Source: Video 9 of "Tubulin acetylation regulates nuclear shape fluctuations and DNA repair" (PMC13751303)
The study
The authors damage DNA in cultured human RPE-1 (retinal epithelial, non-transformed) cells with drugs or radiation, film nuclei and sites of DNA double-strand breaks, and test what microtubules and their acetylation do in nuclear mechanics, break movement and repair.

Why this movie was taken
It is part of the tests with microtubule drugs. Cells express 53BP1–RFP (shown in grey), a marker that forms foci at double-strand breaks. All were treated with cisplatin (2 µM, 24 h) before imaging. Two panels side by side, with no printed labels: by the caption order, left should be the solvent control (DMSO) and right paclitaxel, which stabilises microtubules (100 nM, added 6 h before imaging). Spinning-disk confocal z-stacks, one every 30 s for 10 min (21 frames); no clock is printed. The matching figure panel has a 5 µm scale bar; the length of the bar in the movie is not stated.

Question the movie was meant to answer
How do 53BP1 foci behave over 10 min in cisplatin-treated cells, and does stabilising microtubules with paclitaxel make any difference?

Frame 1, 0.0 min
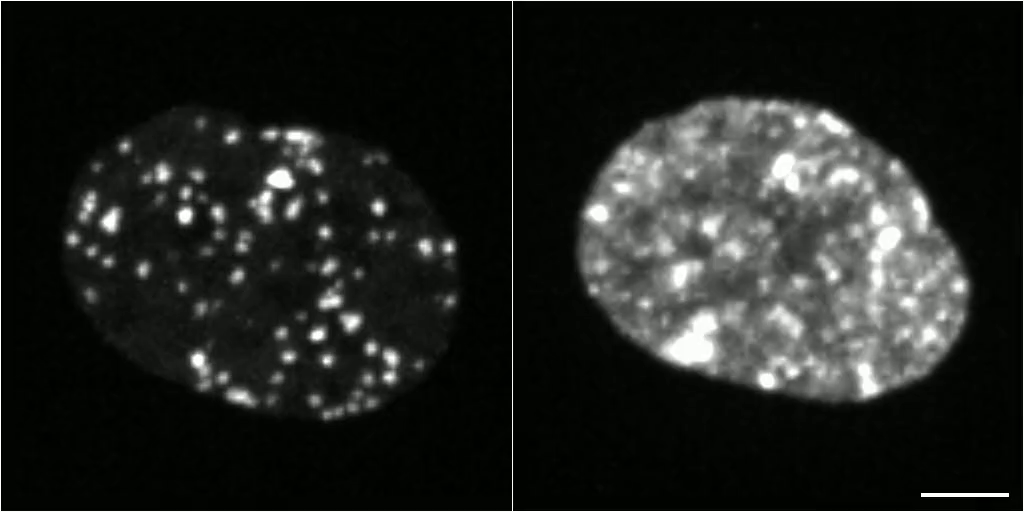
Each nucleus belongs to an RPE-1 cell repairing cisplatin damage. Cisplatin crosslinks DNA, and breaks arise largely when replication forks meet the crosslinks or when crosslinks are excised. 53BP1 then binds modified nucleosomes flanking a break, restrains end resection and favours end joining, so 53BP1–RFP foci report repair domains rather than bare DNA ends. Microtubules, unlabelled here, lie outside the nucleus; in other work they push on the envelope and act through LINC complexes to influence break mobility. Paclitaxel makes them stable and usually more acetylated, so the experiment asks whether dynamic microtubules are needed for foci to move, meet or separate.

Both nuclei already carry a heavy damage response. In the presumed control, 53BP1 is concentrated in dozens of compact foci, with little left in the nucleoplasm; several touch, perhaps as clusters, though overlap in depth could mimic this. In the presumed paclitaxel nucleus, foci sit in a strong, uneven nucleoplasmic pool that spares dark areas, probably nucleoli, and large accumulations lie at the nuclear edge. That contrast may reflect reporter expression or display scaling rather than paclitaxel. Both envelopes are broadly oval with a shallow indentation. Mobility cannot be judged yet.

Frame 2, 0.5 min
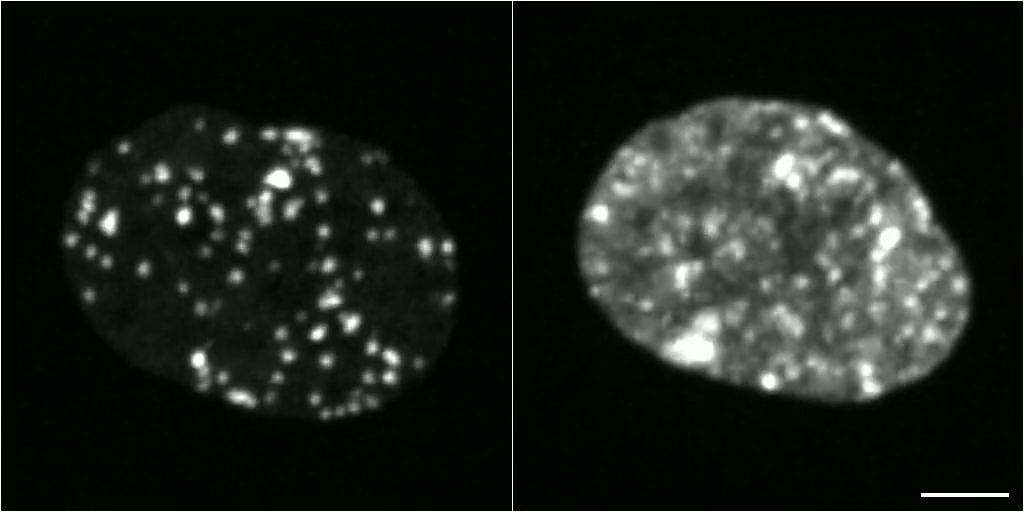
Over 30 s the repair domains hold their places in both nuclei, as expected for 53BP1 anchored to chromatin, a polymer that lets a locus jiggle locally but rarely travel far in this time. In the presumed control, nearly every focus can be matched to its earlier self, with the same neighbours and only slight shifts; no fusion or splitting is clear. In the presumed paclitaxel nucleus, the large peripheral accumulation and the bright interior pair also persist, so these are stable assemblies rather than passing concentrations of protein.

The fainter 53BP1 patches between them change outline more, and the nucleoplasm is slightly dimmer. Exchange of 53BP1 or small chromatin movements could contribute, but bleaching or a small focal shift would look similar. Neither envelope deforms appreciably, so one interval gives no evidence for a paclitaxel effect on mobility.

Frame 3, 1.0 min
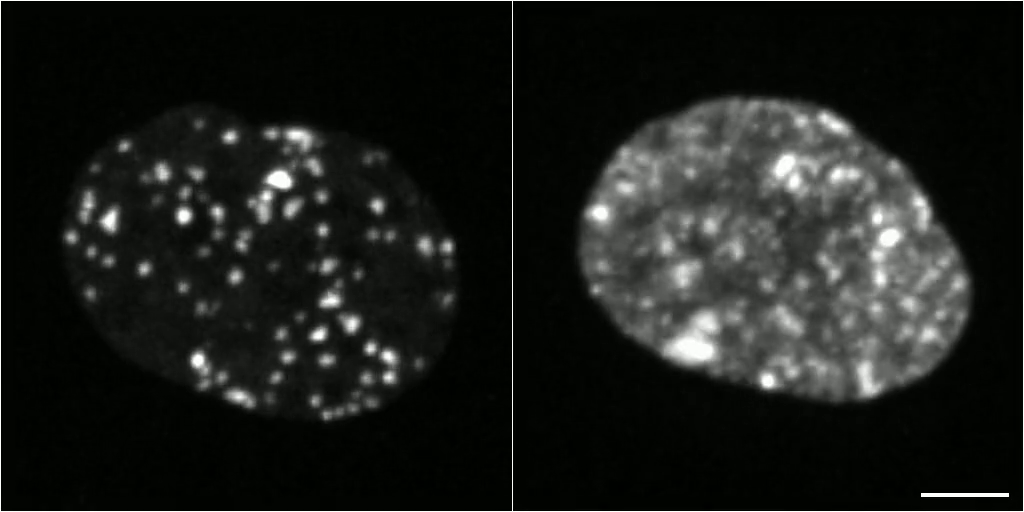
Repair domains stay tethered in both nuclei, and what changes is mostly how neighbouring 53BP1 assemblies are arranged within a fraction of a micrometre to about a micrometre. In the presumed paclitaxel nucleus, two adjacent foci at the lower edge now read as one continuous, elongated body, while a bar-shaped domain near the bright interior pair shows a slight waist between two lobes. Local chromatin jiggling could bring domains together or separate them, but a small tilt or depth shift would do the same, so neither is yet a secure fusion or fission. The large peripheral accumulation and the interior pair persist.

Faint straight streaks of 53BP1 signal cross the nucleoplasm. The oblique one in the right-hand lobe has been there since 0.0 min and is therefore a standing feature, whereas those near the upper edge are weaker and clearest now. They might mark shallow envelope folds or lined-up chromatin; pressing by microtubule bundles is a guess. In the presumed control, foci keep their neighbours with only slight shifts. Stable microtubules therefore have not visibly frozen local rearrangement, though one nucleus per condition cannot settle it.

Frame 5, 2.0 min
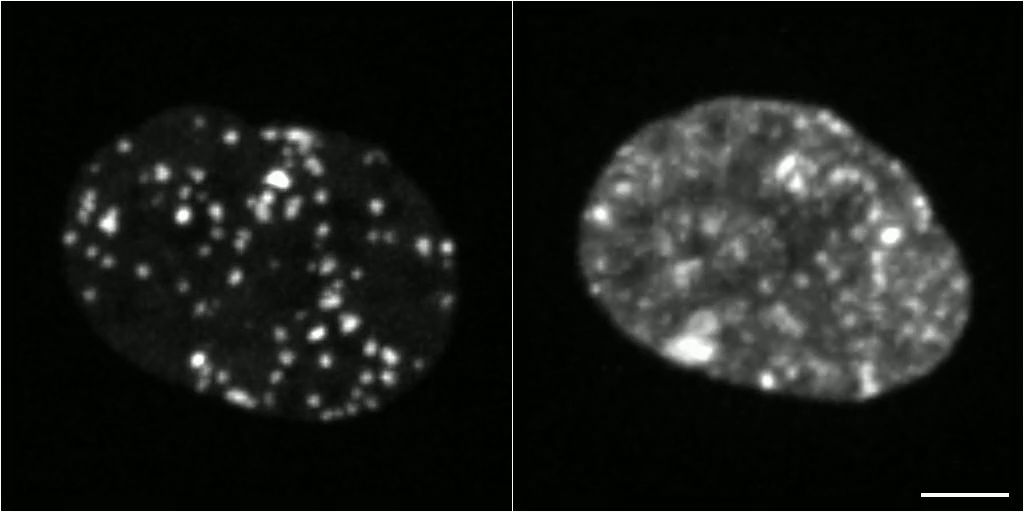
Repair domains in both nuclei still move as tethered chromatin does, and this minute argues against lasting mergers or splits. In the presumed paclitaxel nucleus, the bar near the interior pair, which had shown a waist, is continuous at 1.5 min and remains one curved 53BP1 body at 2.0 min. The elongated body at the lower edge looks beaded at 1.5 min and more continuous again by 2.0 min. Both earlier candidates for fission and fusion are therefore better read as reversible rearrangement within a cluster, or as small depth shifts.

The upper member of the interior pair looks longer. The lobe beside the large peripheral accumulation dims roughly in step with the whole nucleus, as bleaching would do; the accumulation itself is too bright for the display to show any loss, so their contrast is no sign that 53BP1 has left the lobe. The oblique streak in the right-hand lobe persists at unchanged contrast while the upper ones weaken, so it probably follows a stable structure, such as a groove or aligned chromatin.

In the presumed control, foci keep their neighbours and compact shapes, with only slight shifts. Neither envelope deforms noticeably.

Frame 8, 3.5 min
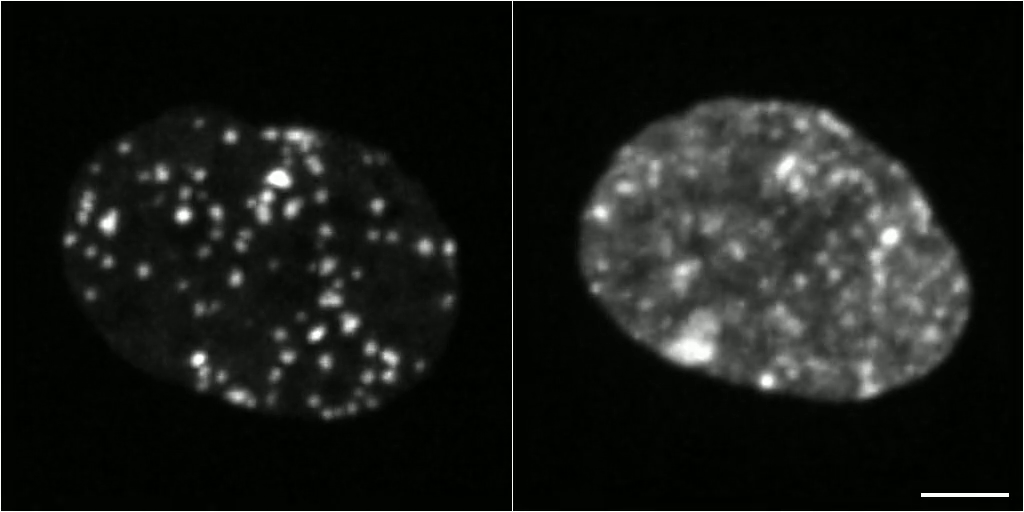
Over these 90 s, repair domains stay tethered in both nuclei, and rearrangement remains local. In the presumed paclitaxel nucleus, the rod-shaped 53BP1 domain at the upper right envelope, slightly beaded at 2.0–2.5 min, reads as an even rod at 3.0 min. It already looked like a rod in the first frames and its parts never separate, so this is a flicker within one domain rather than a merger. The bar beside the interior pair does the opposite, becoming a fainter beaded arc by 3.5 min. The upper member of the pair keeps its elongated shape while its lower partner loses about a tenth of its brightness relative to the nucleus, through either loss of 53BP1 or a depth shift.

Below the bright right-hand focus, the row of 53BP1 beads persists and again reaches faintly toward the bright column at the lower edge. The oblique streak in the lobe beside it is still there. Standing lines of this kind would fit an envelope fold or groove organising nearby chromatin; unlabelled microtubules cannot be assigned as its cause.

In the presumed control, foci keep their neighbours and show only small shifts. Neither envelope deforms clearly, so a mobility difference is still not evident.

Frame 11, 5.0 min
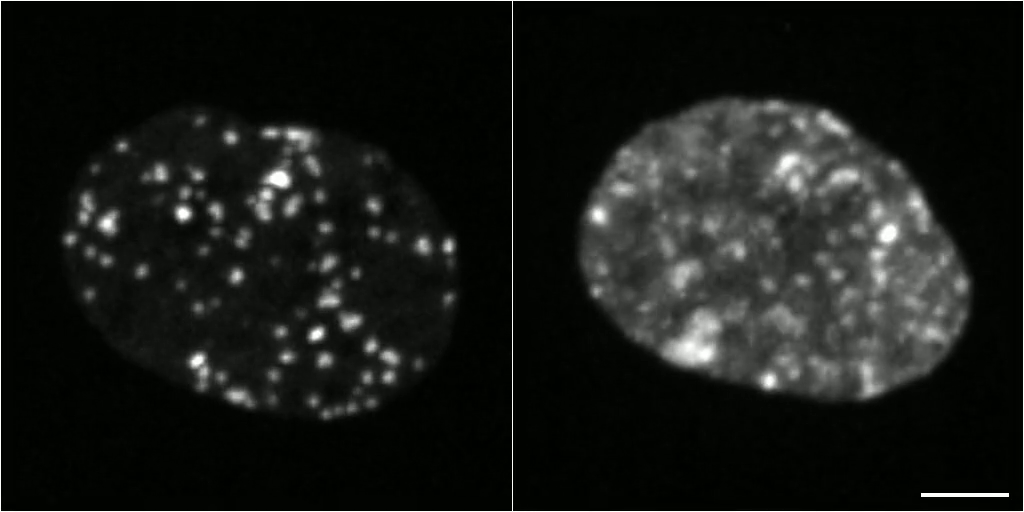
Repair domains remain tethered in both nuclei, but 53BP1 clusters in the presumed paclitaxel nucleus keep changing shape locally. Beside the interior pair, the bar that had loosened into a faint beaded arc tightens by 4.5 min into a brighter, short curved body that is still there at 5.0 min. It thus returns to the form it had in the first minutes. The same piece of damaged chromatin may have drawn together again, or a tilt brought it into better focus; this need not mean that new 53BP1 gathered. In other work, compact 53BP1 foci stay put while irregular, amorphous ones change shape continually (PMC12461648), which suits this contrast between clusters.

The rod at the upper right envelope stays a single body. The lobe beside the large peripheral accumulation and the lower member of the interior pair hold nearly steady relative to the rest of the nucleus, so neither shows lasting loss of 53BP1. The bead row below the right-hand focus persists without clear further extension.

In the presumed control, compact foci keep their neighbours, and neither envelope deforms clearly. Paclitaxel has evidently not abolished local rearrangement here, but relative mobility still requires tracking.

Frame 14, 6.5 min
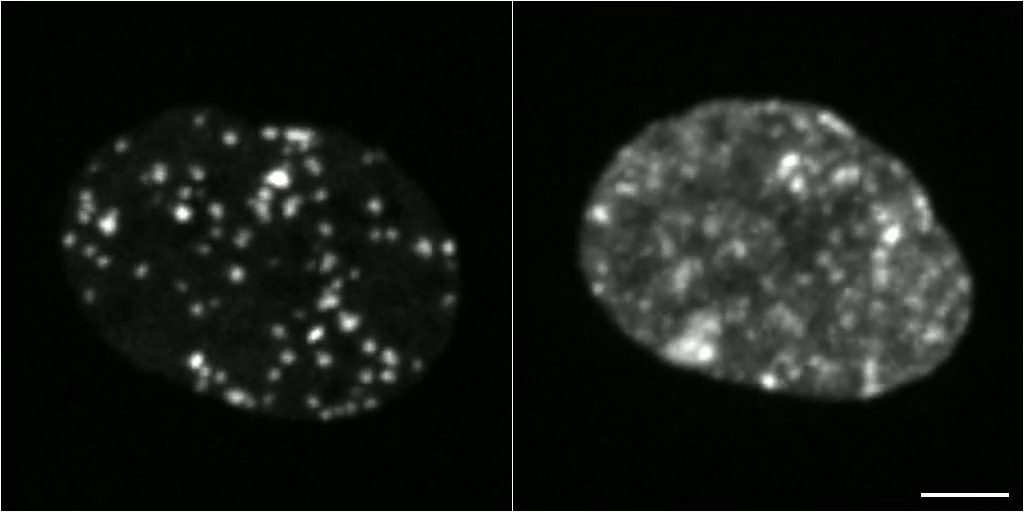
The presumed paclitaxel nucleus keeps its shape. The notch in its right-hand envelope, just below the elongated 53BP1 domain at that edge, has been present since 0.0 min and is no deeper at 6.5 min than it was then: about 0.3 µm, if the bar is 5 µm. It looks sharper or blunter from frame to frame without a trend, so the lamina and the forces on it appear to be in balance over these minutes. The notch roughly lines up with the bright focus, the bead row beneath it and the column at the lower edge. A groove running across the nucleus, with damaged chromatin gathered along it, would explain this alignment. Paclitaxel-stabilised microtubule bundles could press such a groove, but actin or an older fold could too, and neither filament is labelled. The presumed control nucleus has a deeper dent in its upper envelope, so a dent is not specific to paclitaxel.

The lower member of the bead row looks longer at 6.5 min, though the beads remain distinguishable. The curved body beside the interior pair becomes shorter, another fluctuation in cluster shape. Both upper-edge rods persist.

In the presumed control, foci keep their neighbours and the envelope holds its shape. No focus travels far in either nucleus.

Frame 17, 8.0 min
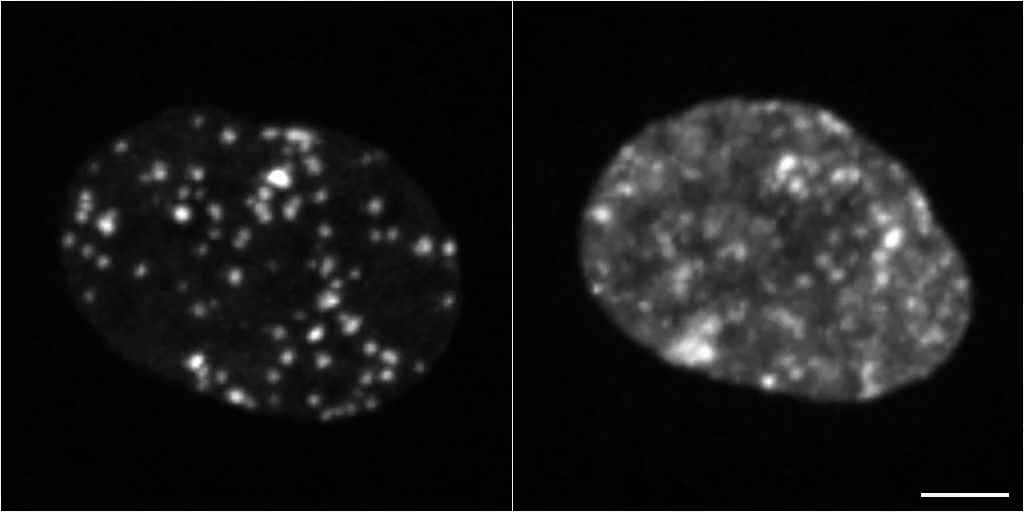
The presumed paclitaxel nucleus holds its standing indentation: the envelope notch is present in every frame to 8.0 min and neither deepens nor relaxes beyond its frame-to-frame variation. Its steadiness fits an elastic lamina and chromatin under a nearly constant load, or a fold set earlier; it gives no sign of active pushing during these 90 s.

Below the bright right-hand focus, the 53BP1 beads remain separate bodies and stay aligned with the notch and the lower-edge column, which keeps the groove idea plausible. The curved body beside the interior pair, continuous at 6.5 min, has a waist again by 8.0 min. The lower member of the pair dims by about a tenth relative to the nucleus while the upper one persists, and the edge rods stay single. These are the same reversible changes within clusters as before, with no domain leaving its neighbours.

In the presumed control, compact foci keep their neighbours and the envelope, with its deeper upper dent, holds its shape. Repair domains in both nuclei thus remain locally confined; the visible difference is in how the 53BP1 is arranged, compact foci against irregular clusters, more than in how far it moves.

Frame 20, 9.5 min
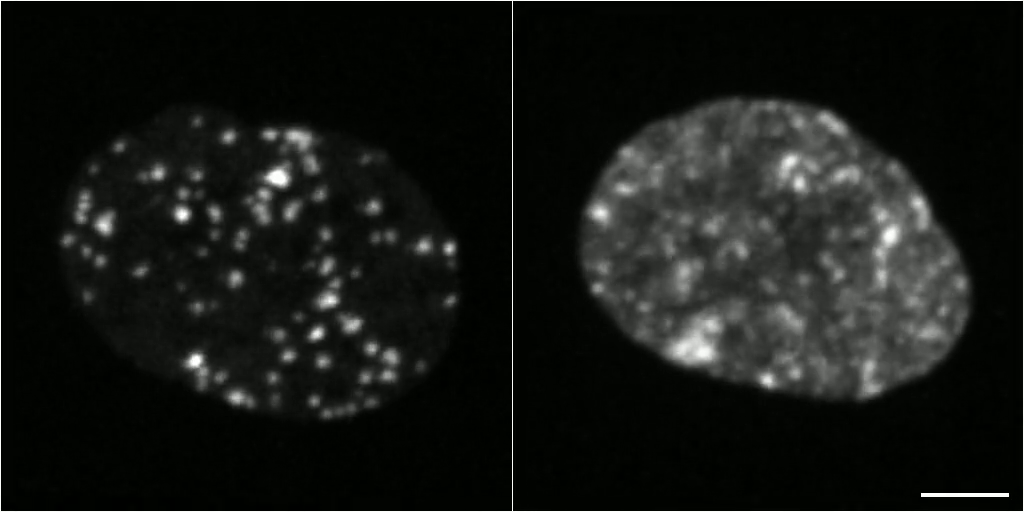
Repair domains remain tethered to local chromatin, and the presumed paclitaxel nucleus still reshuffles only within clusters. Near its centre, two small 53BP1 foci that were apart at 8.0 min are bridged at 8.5 min into a short oblique body, still lobed at 9.5 min. They had also formed one bar at 0.0 min and been bridged at 7.5 min, so this pair joins and parts repeatedly, as neighbouring pieces of one flexible chromatin region would; a depth shift could look similar. The lower member of the interior pair is distinct again, so its latest dimming was not loss of the domain.

The bead row below the right-hand focus stays aligned with the lower-edge column, while the envelope notch persists unchanged. A lasting groove therefore remains plausible, though its cause is unlabelled.

In the presumed control, foci keep their neighbours, but their whole pattern has now spread by about 1% along the nuclear long axis since the start. That small shared stretch suggests slow spreading of the nucleus, and it adds to each focus's apparent motion. Paclitaxel has not visibly abolished local motion in this nucleus; whether it reduces mobility needs many cells, with nuclear movement and deformation corrected.

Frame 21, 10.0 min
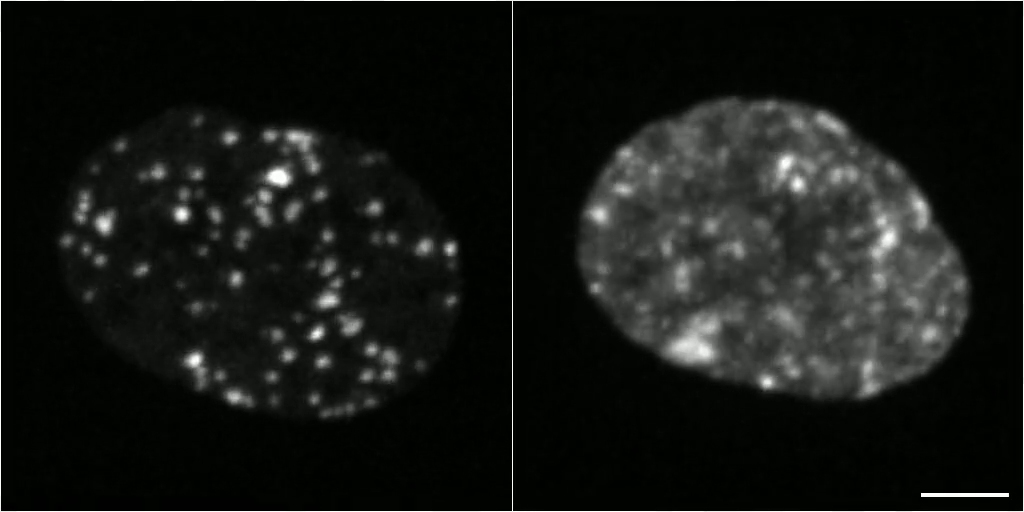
Repair domains end the movie still tethered, and another apparent joining in the presumed paclitaxel nucleus comes apart. The curved 53BP1 body beside the interior pair, continuous at 9.5 min, now shows two rounded lobes. The central oblique body is fainter but still lobed, so neither supports stable fusion. An elongated patch near the lower right envelope becomes a compact focus, through local chromatin rearrangement or a small depth shift. The upper-edge rods stay single, as they have been since the start, so they are elongated domains rather than mergers caught here.

Below the bright right-hand focus, the nearest bead now abuts it while the next stands apart. A faint straight line continues toward the lower-edge column, as it did in the first minute, and the oblique streak and the envelope notch are still in place. A standing groove fits these lines, although its cause remains unlabelled.

Foci in the presumed control keep their neighbours, while their pattern ends about 1.5% longer along the nuclear axis. Over 10 min this pair shows confined motion in both nuclei, with typical net shifts of 0.1–0.2 µm if the bar is 5 µm. The brighter nucleoplasm under presumed paclitaxel makes its foci harder to locate, so a small mobility effect remains unresolved.

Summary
53BP1 assembles on chromatin flanking double-strand breaks, so each focus moves only as far as its chromatin fibre and nucleus allow. Cytoskeletal forces outside can add motion by deforming the envelope. In the presumed control, dozens of compact repair domains kept their neighbours from 0.0 to 10.0 min. In the presumed paclitaxel nucleus, 53BP1 formed irregular clusters within a strong nucleoplasmic pool, and the large peripheral accumulation persisted. Small clusters there reshuffled reversibly: the bar beside the interior pair and the two central foci joined and parted several times. No fusion or fission is secure, and the edge rods were rods from the start.

The right-hand envelope notch and the oblique streak in that lobe were present throughout and did not change measurably. The presumed control has a deeper, equally steady dent. Both nuclei dim, by about a quarter in the control and two fifths in the other, most likely from bleaching.

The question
The movie answers this partly. It shows clearly that 53BP1 foci in cisplatin-damaged nuclei persist and are confined over 10 min. If the bar is 5 µm, tracked foci in both nuclei end only about 0.12–0.17 µm from where they began, after removal of shared nuclear motion, against a nearest-neighbour spacing of about 1.2 µm. Once the frame-to-frame locating error is allowed for, the two nuclei do not differ. So this pair shows no reduction in mobility under paclitaxel. That does not exclude one: there is one nucleus per condition, the panels are unlabelled, and about four in five control foci could be followed but fewer than half of those in the brighter nucleus. The presumed control is also quiet: its foci moved less than those of the control-siRNA nucleus in the study's Supplementary Video 2 and nearer to the nocodazole one, leaving little room to see a fall. In BRCA1-deficient mouse fibroblasts given a PARP inhibitor, taxol and nocodazole both lowered focus mobility across many nuclei (PMC12174318). The same kind of tracking over many cells is needed here.

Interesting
1. In the presumed paclitaxel nucleus, the steady notch lines up with a row of 53BP1 foci and a faint line toward the lower-edge column. A standing groove may gather damaged chromatin or simply make it look denser. In human fibroblasts, paclitaxel packs microtubules and vimentin into bundles against the deformed nuclear envelope (PMC12863304), so such a cause is possible. The alignment is fairly certain, the cause unknown. Test: image lamin, microtubules and vimentin in 3D, then disrupt LINC complexes.

2. In the presumed control, the whole focus pattern lengthens by about 1.5% along the nuclear axis, mostly after 5 min; the presumed paclitaxel nucleus shows no such stretch. Slow nuclear spreading would explain it, so part of focus motion is shared strain. Confidence is moderate for the stretch, low for any link to the drug. Test: track foci with a lamin and a chromatin marker, separating shared from individual motion.

3. Compact foci fill one nucleus, and irregular clusters, diffuse 53BP1 and large peripheral accumulations the other. In other work compact foci are stationary and amorphous ones change shape, with faster 53BP1 exchange (PMC12461648), so focus type could explain the reshuffling without paclitaxel. The study's Video 2 control nucleus also has a strong diffuse pool, so the drug is not required for that. Cell-cycle stage or reporter level are alternatives. Test: co-stain γH2AX and cyclin A, and match expression across many cells.

